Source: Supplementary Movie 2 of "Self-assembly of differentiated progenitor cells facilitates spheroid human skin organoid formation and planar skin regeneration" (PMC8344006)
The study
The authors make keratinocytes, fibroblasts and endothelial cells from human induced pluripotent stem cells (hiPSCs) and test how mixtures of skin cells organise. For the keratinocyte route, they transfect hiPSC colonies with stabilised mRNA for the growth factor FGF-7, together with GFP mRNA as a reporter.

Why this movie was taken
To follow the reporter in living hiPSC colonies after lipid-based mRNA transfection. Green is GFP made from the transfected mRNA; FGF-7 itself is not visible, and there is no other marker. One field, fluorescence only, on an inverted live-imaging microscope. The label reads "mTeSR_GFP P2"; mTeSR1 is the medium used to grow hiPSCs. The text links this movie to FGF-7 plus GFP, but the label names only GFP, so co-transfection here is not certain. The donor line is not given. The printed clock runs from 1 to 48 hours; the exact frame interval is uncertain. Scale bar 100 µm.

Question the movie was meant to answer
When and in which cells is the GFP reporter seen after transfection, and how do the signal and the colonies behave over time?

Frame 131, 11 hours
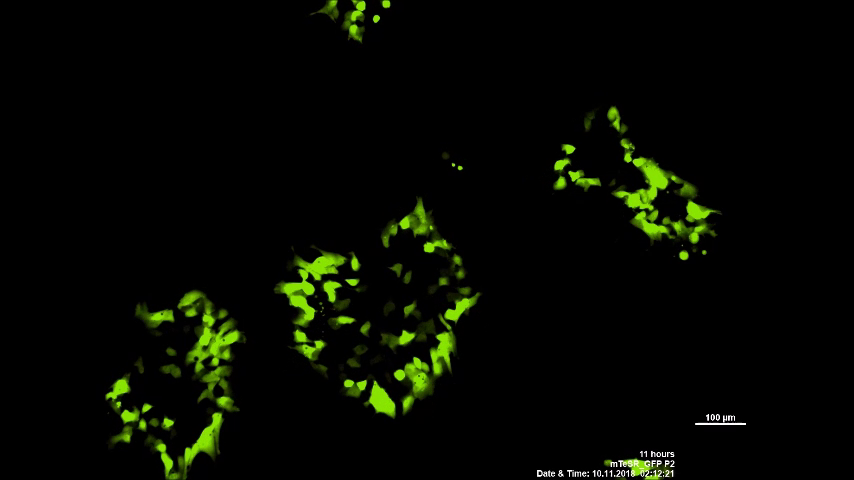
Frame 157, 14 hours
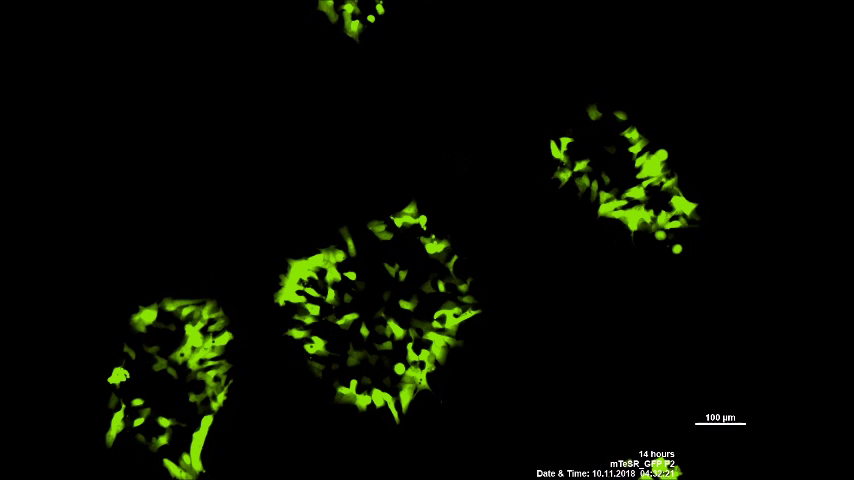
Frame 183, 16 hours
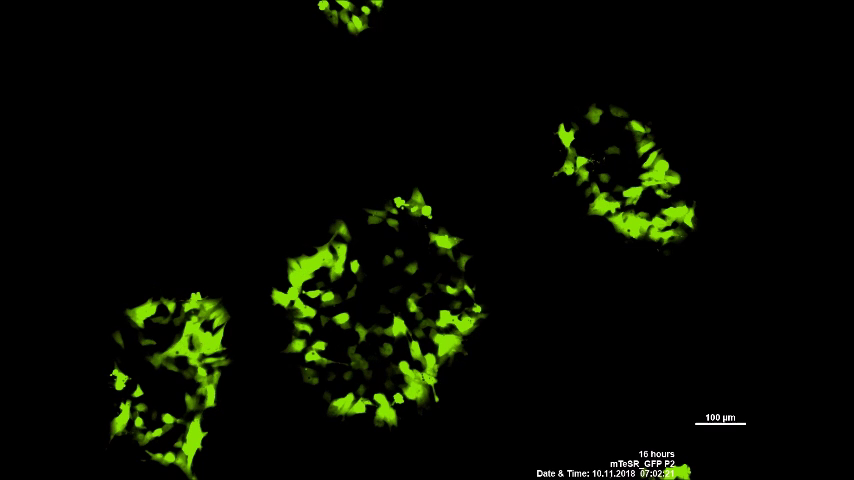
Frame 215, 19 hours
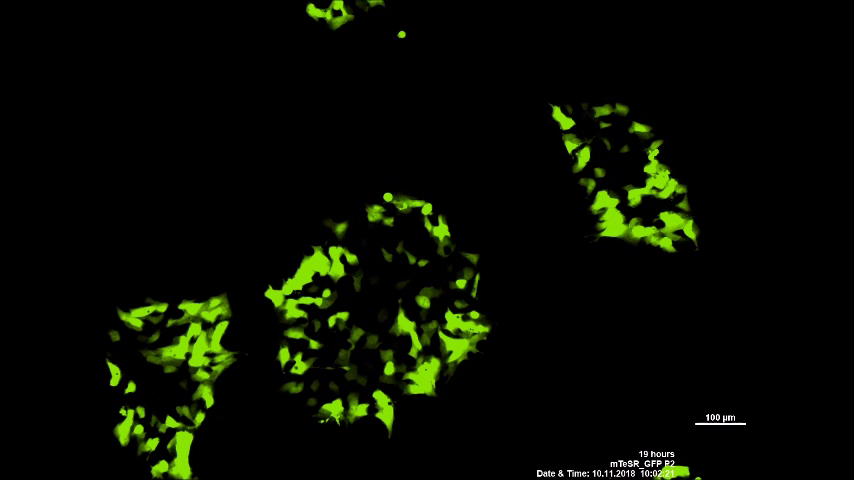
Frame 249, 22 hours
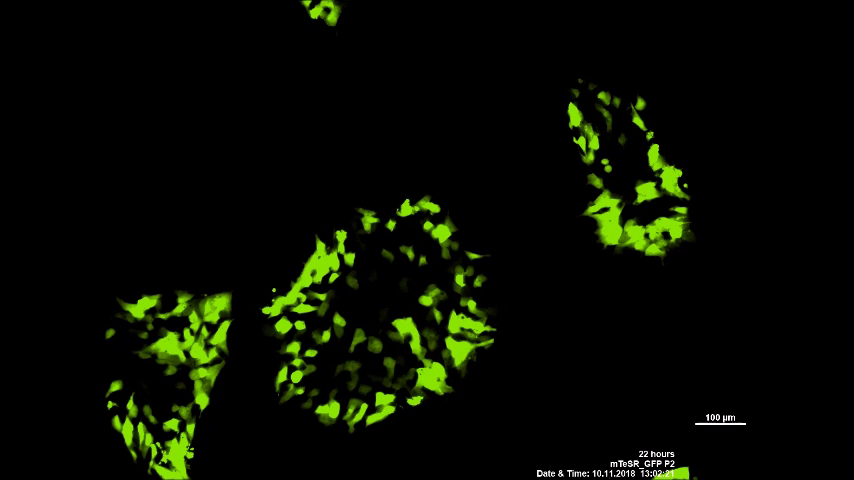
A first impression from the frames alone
A long, thin GFP-filled thread crosses the epithelium, lengthens and becomes beaded. Seen: a hair-thin process leaves a bright cell at about 16 h. By about 18.5-19 h it is a straight, faint, beaded line roughly 100 µm long by the scale bar, several cell widths, and it is no longer evident at about 20 h. My notes missed it. Established: cytosolic GFP fills cell extensions, and thin membrane tubes can pearl when tension or cytoskeletal support changes. Inference: it could be a retraction fibre left by a cell moving apart, a stretched bridge between daughters, or a tunnelling-nanotube or cytoneme-like link. A link of that kind could carry GFP or mRNA to cells that were never transfected and would complicate reading the mosaic as delivery dose.

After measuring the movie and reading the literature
A stem cell's thread touches a distant cell
In one case, a brightly labelled human stem cell put out a hair-thin, later beaded extension that overlapped a dim cell beyond its neighbours for hours and then vanished within about 20 minutes, with no rise in green protein seen in the dim cell while they touched.

What cannot be tested comes first: with cytosolic GFP alone, in one plane, every 10 min, nothing here shows whether the contact was open or closed, or what drove it. The account is of one thread with a partner, out of two threads followed.

Within an hiPSC colony a strongly GFP-positive cell near the lower-left rim puts out a hair-thin process towards the interior. The first reader saw it from frame 181; it starts at frame 147, about 12.5 h. It is no scratch or codec line: its contrast exceeds parallel controls in 12 of 12 sampled frames, though weakly in two, and is absent before and after.

At first the tip advances about 14 um while the donor's edge stays still, so this phase is outgrowth. By about frames 167-172 the tip overlaps a dim cell beyond a dark gap, presumably filled by unlabelled cells; this stretch was judged by eye. From frame 188 the donor moves left while the thread remains on the dim cell, so later lengthening is largely stretching, and bulges appear. At frame 223 one bright blob lies nearer the donor; at 224 it is gone. Recoil is the likelier end, but shedding of a fragment is possible. The episode lasts about 7 h. Length is up to 67 um on hand-placed lines and 98 um on the automatic trace.

A daughter bridge is unlikely: the cells were already apart at frame 100 and differ greatly in GFP. A retraction fibre fits the late phase. The concern that such links spread GFP or mRNA gets no support during contact: the contacted cell went from 51-59 to 37-42 while nearby dim cells brightened. Against this, it rose again to 50 after release, and its outline partly merges with another cell. A small or delayed transfer therefore stays open.

A second thread at the colony's right edge keeps its bulbous tip in place over dark space while the body shifts, then fragments into beads and shortens. It looks more like an anchored or trailing fibre, so it does not repeat the contact. The other movies cannot test either case.

The paper uses the movie for expression timing, and the figures that show this experiment mark no threads. Protrusions that bulge, reach non-neighbours or retract are known from mouse blastocyst and neuroepithelium. What remains is one well-followed example in a human iPSC colony.

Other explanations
1. Pure retraction fibre: 12%. For: late lengthening with the donor leaving; in the second thread the tip stays near x 508 while the body shifts. Against: growth in frames 147-156 with the donor edge still; this rests on a 14 um advance.
2. Open nanotube passing GFP or mRNA: 10%. For: long, beaded, hours of contact; small rise after release. Against: no gain during contact. One cell only; a small mRNA dose would not be seen.
3. Stretched bridge between daughters: 3%. Against: the two cells were already apart in sampled frames 100-144 and differ greatly in GFP (about 227, clipped, against about 52).
4. Two protrusions meeting, the dim cell making part of the thread: 3%. For: the outer bulge lies on the dim cell's edge. Against: that bulge is brighter than the dim cell and goes when the thread goes.
5. Scratch, debris, codec line or rims of dim cells: 2%. Against: grows from the cell, turns with it, exceeds parallel controls.
End by shedding of a fragment, in place of recoil, is open under readings 1, 2 and the best explanation.

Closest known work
Nearest opened: PMC6997949 (passages), review of TNTs, cytonemes and bridges in embryos. Same: thin actin protrusions up to 35 um from mouse inner cell mass to mural trophectoderm, with bulges moving along them; outgrowth kept apart from cell dislodgement. Differs: embryo. Left as new: one example in a cultured human iPSC colony.
PMC8995095 (opened, passages): chick neuroepithelium, lateral protrusions touch non-neighbours, extend, retract, do not appear to fuse; similar in human tissue. Differs: lamellipodia-like, other cell type.
PMC10711657 (opened, passages): TNTs made by outward actin extension, CAD cells, median duration 33.5 min in controls. Differs: actin and vesicle transfer shown; here about 7 h and neither tested.
PMC7018976 (opened, passages): model of beaded nanotubes.
PMC9143920 (opened, passages): review of mRNA transfer by TNT, including keratinocyte mRNA to Langerhans cells. Transfer not seen here.
PMC5180355 (opened, passages): filopodia against TNT regulators.
PMC4585647 (opened): time-lapse of human pluripotent cells; no match for protrusion, filopod, extension, nanotube.
Not opened, search hits only: PMC12327944 (zebrafish keratinocyte cytonemes), PMC3281129 (Oct4 transport), PMC2648987 (ES-cell microvesicles carrying GFP mRNA).

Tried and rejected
The automatic tip tracer failed in frames 158 and 163-178 (donor's dim skirt) and ran to its search limit in 172-187; lengths from those frames are not used. A fixed-point reading of the dim cell missed it in some frames and was replaced by segmentation. A whole-movie ridge search gave 462 detections; of the 20 viewed, most were elongated cells or rims and one led to the second thread; the main thread is not among the longest 60 listed, so the search is insensitive to it and no frequency is claimed. The candidate at frame 205 (472, 289) is a spindle-shaped cell.

